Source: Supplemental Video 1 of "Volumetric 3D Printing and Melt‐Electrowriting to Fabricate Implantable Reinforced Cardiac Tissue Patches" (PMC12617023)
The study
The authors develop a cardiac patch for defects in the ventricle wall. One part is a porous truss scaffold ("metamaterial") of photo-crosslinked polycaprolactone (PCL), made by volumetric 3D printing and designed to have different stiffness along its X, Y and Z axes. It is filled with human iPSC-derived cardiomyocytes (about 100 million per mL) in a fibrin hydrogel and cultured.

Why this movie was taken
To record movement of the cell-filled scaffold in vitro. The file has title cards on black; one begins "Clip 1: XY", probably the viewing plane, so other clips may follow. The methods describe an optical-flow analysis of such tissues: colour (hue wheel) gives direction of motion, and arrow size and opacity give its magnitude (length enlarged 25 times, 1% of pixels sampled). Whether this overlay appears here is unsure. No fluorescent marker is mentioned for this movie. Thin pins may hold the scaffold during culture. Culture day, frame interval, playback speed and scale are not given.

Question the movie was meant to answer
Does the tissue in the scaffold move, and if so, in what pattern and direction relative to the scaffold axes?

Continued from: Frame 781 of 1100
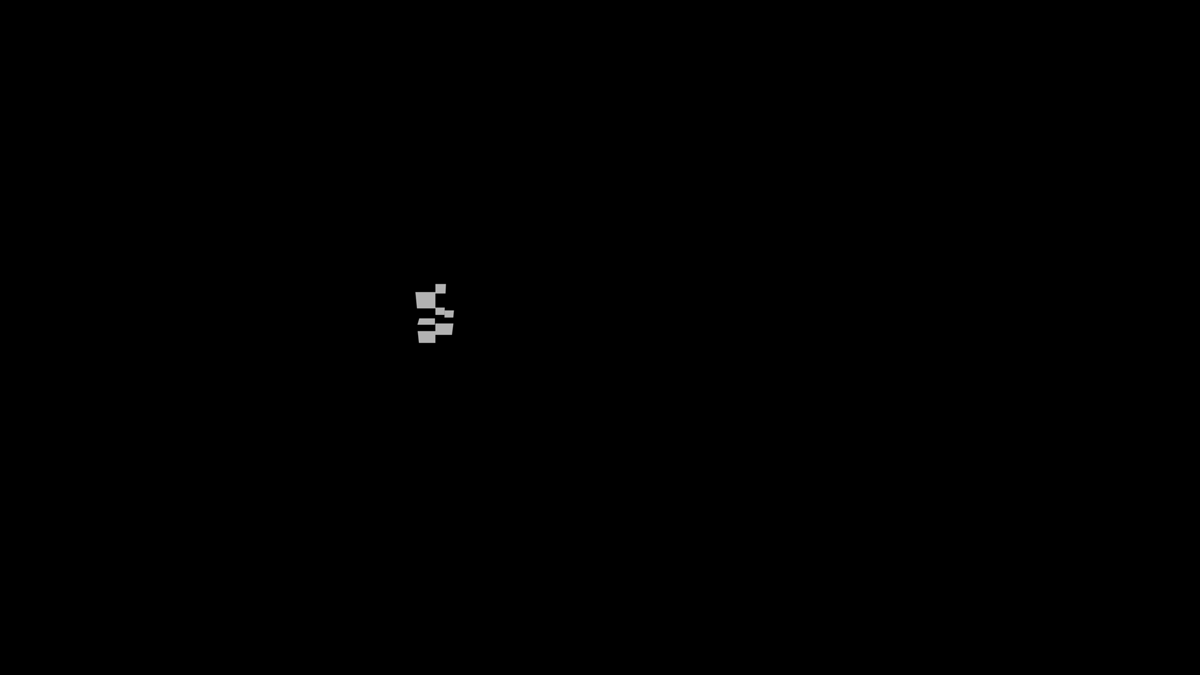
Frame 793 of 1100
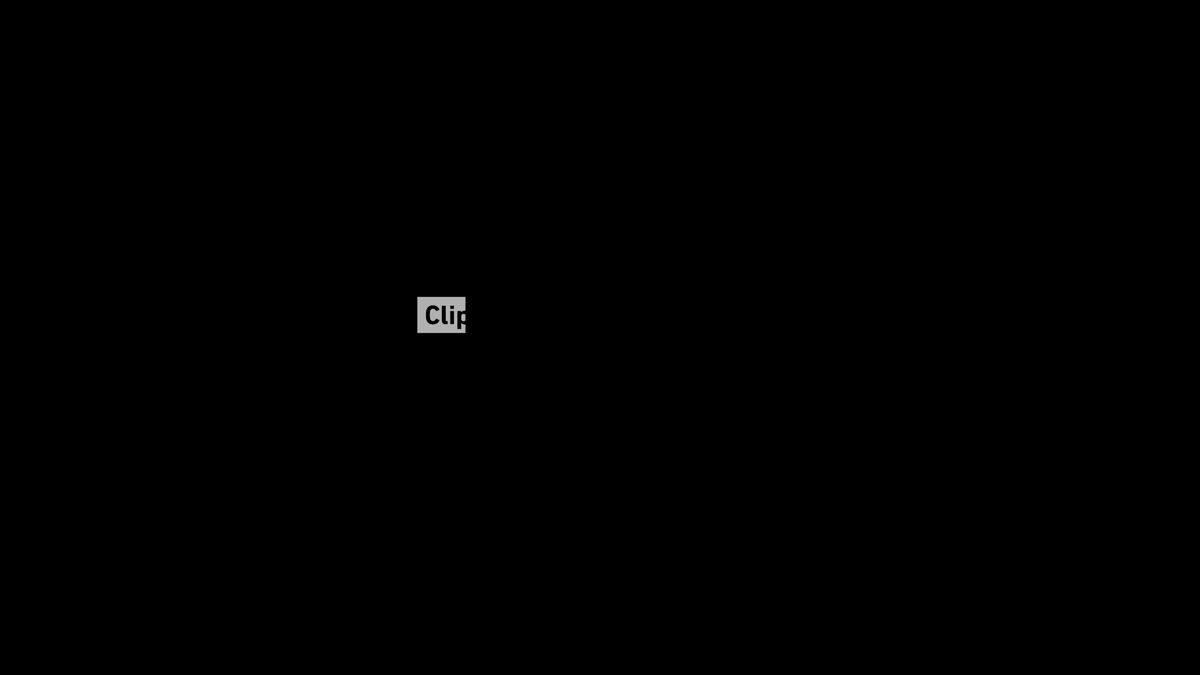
The heart muscle is still out of view, so its cardiomyocytes cannot be scored as contracting or resting. The loose blocks have closed into a label that now reads "Clip", which confirms a third card; the face is not yet named, though XY is expected.

When the tissue returns, timing between pores will matter as well as direction. In well-coupled heart muscle, gap junctions carry the impulse across millimetres within a fraction of a second, so neighbouring pores should shorten almost together. That is what the two earlier faces showed, since their regions moved within about two frames of each other. PCL struts do not conduct the impulse, so tissue would have to be continuous through the pores. The struts could also drag a quiet pore along with an active one, so matched movement is weaker evidence for coupling than matched calcium signals would be. Pores twitching independently would suggest poor coupling, and their scattered pulls could partly cancel at the shared struts.

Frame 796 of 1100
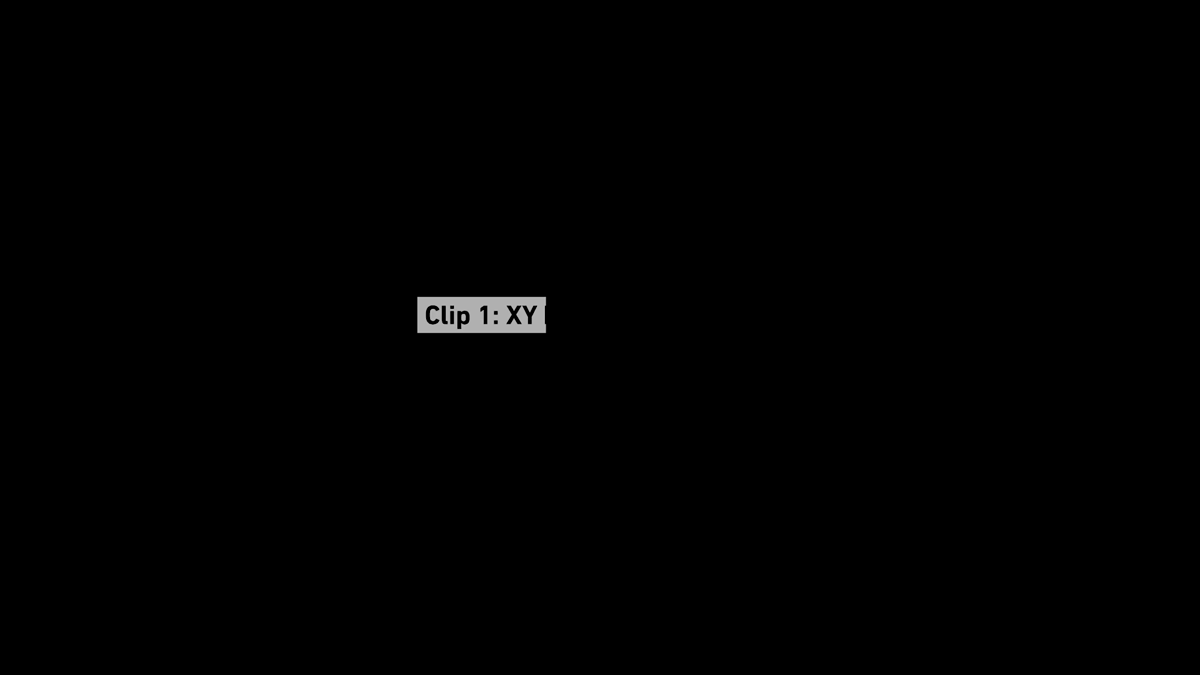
The engineered heart muscle is still out of view, so its cardiomyocytes cannot be scored as contracting or resting. The growing label now reads "Clip 1: XY", which confirms the face expected next. It is the third card numbered 1, so my suggestion of a one-off slip looks weak; the number may restart for each face or have been copied, and it gives no recording order.

On this face, Z points toward the viewer, so the tissue's shortening along Z could show only as focus change. Depth also matters for the cells themselves. In dense cardiac tissue generally, oxygen diffuses only a few hundred micrometres at most, so cardiomyocytes near open faces and pores are usually best supplied. Without a scale, no such limit can be placed here, but a poorly supplied core could weaken the pull and make neighbouring pores move unequally, whatever the truss stiffness.

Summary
Human iPSC-derived cardiomyocytes in fibrin fill the pores of a PCL truss. In cardiomyocytes generally, a calcium rise lets myosin pull on actin; here that force should pass through fibrin to the struts, which recoil when the cells relax.

Frames 1–303 are titles. On the YZ face (frames 305–509), the muscle makes eight regular contractions about 25 frames apart. At each, lower strut ends draw together by about 1.6% of their spacing, central tissue and the thick lower strut travel 0.6–0.7% of the construct's width, and the whole front shifts slightly. All then return.

On the XZ face (frames 569–773), six smaller contractions come about 31 frames apart: the sides draw together by about 0.3% while the folded central mass shifts against most struts. On the XY face (frames 831–1005), nine contractions come about 18 frames apart. There the construct mostly turns, by about a third of a degree: the corner far from the dish wall moves about 0.5% of the width, the side nearest the wall much less, and there is little net shortening. Specks drift steadily throughout and the dish wall stays still, so neither flow nor camera movement explains the rhythm. The closing frames are a logo.

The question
The tissue does move: it beats rhythmically on all three faces and returns to rest each time. Regions move nearly together, within about two frames on YZ and XZ. The pattern is inward convergence plus a bodily shift on YZ, slight convergence on XZ, and mainly turning on XY.

Direction relative to the scaffold axes is only partly answered. Movement is largest on YZ and smallest on XZ, but the axes within each face are not marked, magnification may differ, and the construct shifts or turns as it beats. There are no motion arrows and no unreinforced control. Beat spacing differs between faces; without the frame rates this cannot be assigned to the cells, so no rate can be given.

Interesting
1. A free tissue edge on YZ curves inward between two strut ends (frame 307). Cells may have compacted the fibrin and left resting tension between beats. I am moderately sure of the shape but less sure of the cause, since casting could produce it. Cell-free fibrin controls, edge tracking through culture and myosin inhibition would test this.

2. Much of the XY movement is the whole construct turning, with the side by the dish wall moving least (frames 831–1005). The wall may anchor one side, so that shortening or bulging elsewhere pivots the rest; displacement arrows would then overstate local contraction. I am fairly sure of the turning, less of the cause. Removing rigid motion before mapping strain, and refilming away from the wall, would test this.

3. On XZ, small gaps separate tissue from struts in outer pores, and the folded central mass moves against most struts at every beat (frames 569–773). Partly detached tissue may shorten without loading the PCL, so uneven attachment could mimic directional stiffness. The gaps and the opposed movement are fairly clear; their cause is a guess, and focus change may contribute. Sections stained for fibrin, sarcomeres and viability, and scaffolds with stronger fibrin adhesion, would test this.

